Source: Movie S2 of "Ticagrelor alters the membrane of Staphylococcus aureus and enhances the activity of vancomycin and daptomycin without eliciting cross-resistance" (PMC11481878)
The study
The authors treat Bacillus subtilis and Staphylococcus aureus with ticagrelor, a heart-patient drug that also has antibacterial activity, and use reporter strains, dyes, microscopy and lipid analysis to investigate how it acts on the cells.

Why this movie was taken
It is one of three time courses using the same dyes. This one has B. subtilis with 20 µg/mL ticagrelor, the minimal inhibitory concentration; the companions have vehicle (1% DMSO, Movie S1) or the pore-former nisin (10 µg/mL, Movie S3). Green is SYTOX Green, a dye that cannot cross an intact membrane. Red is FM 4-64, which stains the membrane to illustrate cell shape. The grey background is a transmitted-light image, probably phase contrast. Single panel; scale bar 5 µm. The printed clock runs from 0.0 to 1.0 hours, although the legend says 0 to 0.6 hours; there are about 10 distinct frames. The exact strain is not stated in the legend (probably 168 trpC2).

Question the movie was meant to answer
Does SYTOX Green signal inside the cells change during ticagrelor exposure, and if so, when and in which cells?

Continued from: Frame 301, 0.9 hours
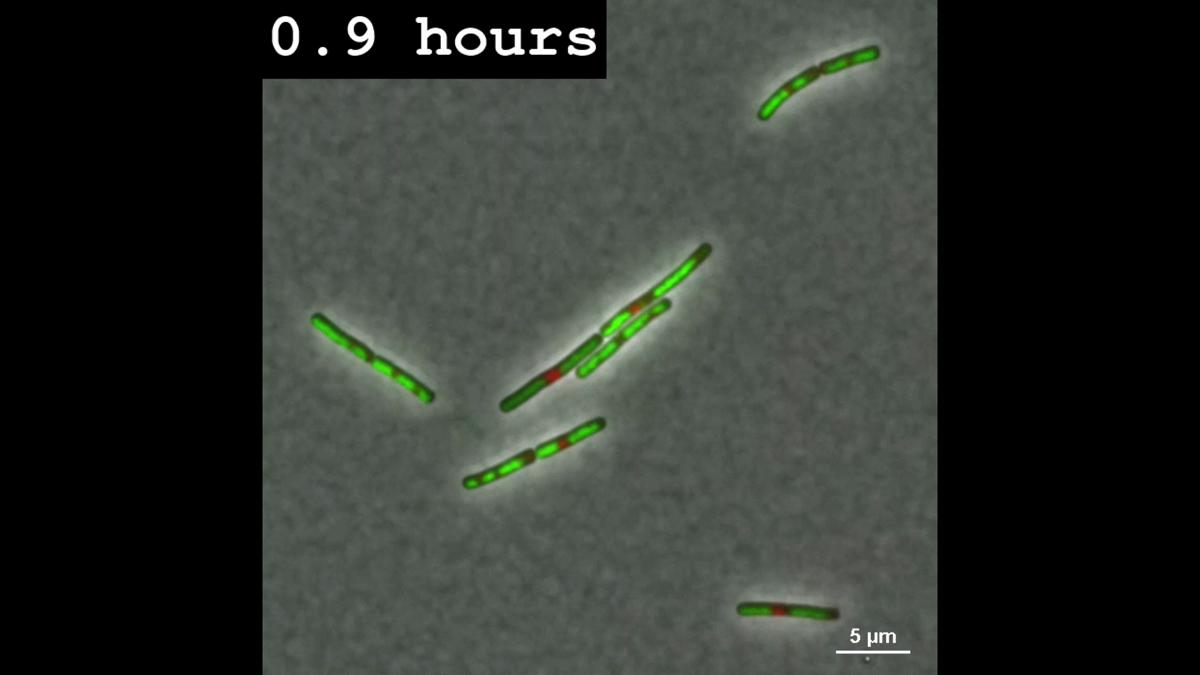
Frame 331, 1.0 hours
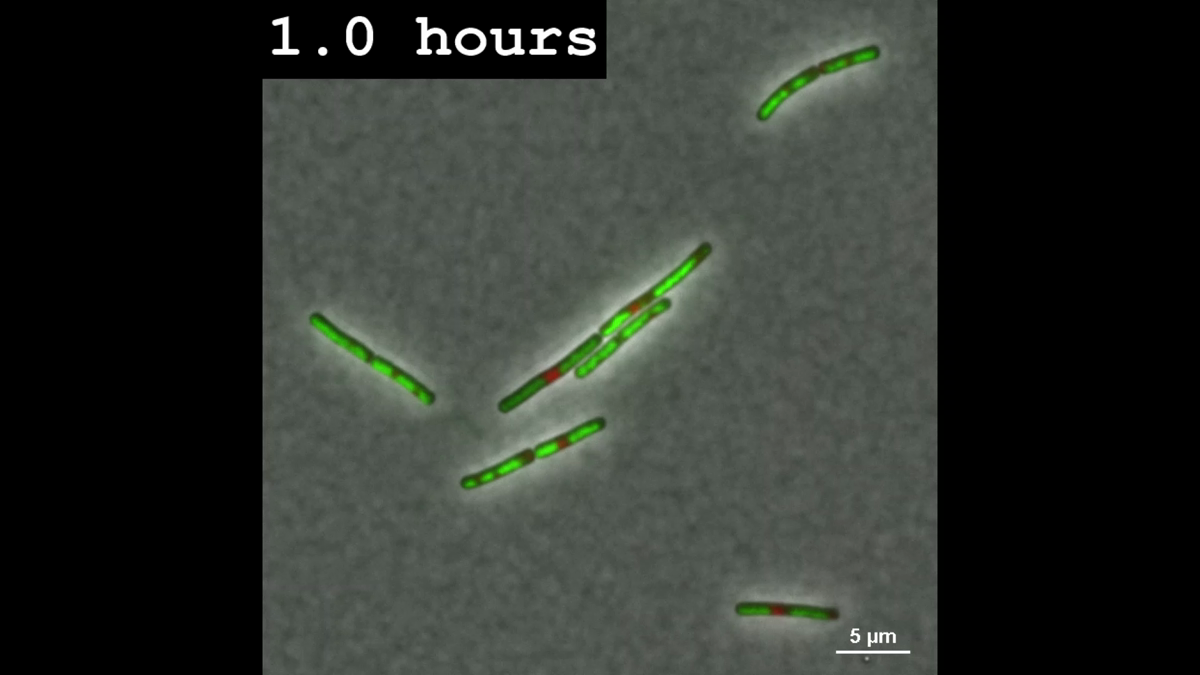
The system has settled: no compartment gains SYTOX strongly over these last six minutes. The brightest dim slightly, the outer half of the lower chain rod still creeps upward, and that rod and the isolated rod end weak. The dye remains largely in blocks rather than spreading evenly, so the chromosomes are still held inside each rod as nucleoids, and the wall keeps its shape without lysis.

FM 4-64 foci fade a little more, in the left and curved pairs but also in the weakly filled isolated rod. SYTOX can hardly be masking that last focus, so bleaching is the simplest common cause. The lower chain rod keeps its large focus.

Taken together, SYTOX entry begins between 0.1 and 0.2 hours and reaches every compartment by about 0.5, at very different rates. In the vehicle movie no rod takes up SYTOX over the same hour and the cells keep growing, so exposure to the dyes and DMSO alone does not open the barrier, and ticagrelor is the likely cause. Under nisin every compartment is brightly filled by 0.1 hours. Ticagrelor therefore makes the membrane leaky later and far less evenly, after its organisation was already disturbed. Dye entry alone does not show when cells died.

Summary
*B. subtilis* cells depend on a closed lipid membrane to hold ions and turgor, while the surrounding wall sets their shape. At 0.0 hours, the membrane excludes SYTOX everywhere, but FM 4-64 is already patchy, unlike the even outlines of the vehicle movie. By 0.1 hours, its foci are brighter, and the chain and the short rod beside it have shortened by 7–9%, still without dye entry. Between 0.1 and 0.2 hours, SYTOX reaches the DNA in most rods. Entry then spreads one compartment at a time, with sisters joined at a septum often differing. Compartments generally shorten and narrow around the time they begin to leak. The last one, a sister in the left pair, opens between 0.4 and 0.5 hours and is filled by 0.6.

Most compartments then approach a plateau. The late-leaking lower sister fills until about 0.8–0.9 hours, while the lower chain rod and isolated rod fill slowly and stay weak. The walls keep their shape without visible lysis. After their initial loss the rods lengthen slowly, ending 3–9% longer than at the start, and the left pair a fifth longer. Vehicle cells more than double their area by 0.4 hours. Altered membrane organisation, loss of turgor and then uneven permeabilisation fits best.

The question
Yes, SYTOX signal inside the cells rises. It is absent at 0.0 and 0.1 hours. At 0.2 hours it is strong in the inner half of the upper chain rod, the short rod beside it and half of the curved pair, and weaker in the rest of the chain, the curved pair's other half, one lower sister and, faintly, the isolated rod. One left sister follows at the first 0.3-hour frame and the other lower sister at the second. The last left sister is dark at 0.4, weak at 0.5 and strong at 0.6. The lower chain rod and isolated rod stay weak through 1.0 hours.

The companions sharpen this. No rod takes up SYTOX with vehicle over the hour, whereas under nisin all are brightly filled by 0.1 hours. The effect therefore goes with ticagrelor, but is slower and less even than that of a pore-former. The movie covers only a few cells, and it does not show the breach's structure, whether bright rods stay open, or when cells died.

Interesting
1. Length loss follows each compartment's own leak. Both left sisters and both lower sisters shorten and narrow as dye appears in them, the still-dark left sister keeps its width, and the chain and short rod shorten one step before detectable dye. This probably marks loss of turgor, through leaks too small for SYTOX at first. Confidence is moderate, since distances between foci also shrink in the chain and isolated rod. Test with a membrane-potential dye, a potassium probe and osmotic shocks.

2. FM 4-64 foci precede dye entry, and prominent ones persist in the two weakest rods, while those in the last-leaking sister fade before its barrier opens. They may be infoldings or fluid lipid domains that accompany damage without being the holes. Confidence is moderate that they come first, low on function. Test with fluid-lipid probes and electron microscopy.

3. Breached rods lengthen slowly, but so do nisin-treated rods already full of SYTOX. This is probably passive wall stretching rather than recovery. Confidence is low to moderate. Test by washing out the drug and following regrowth, and in mutants lacking autolysins.

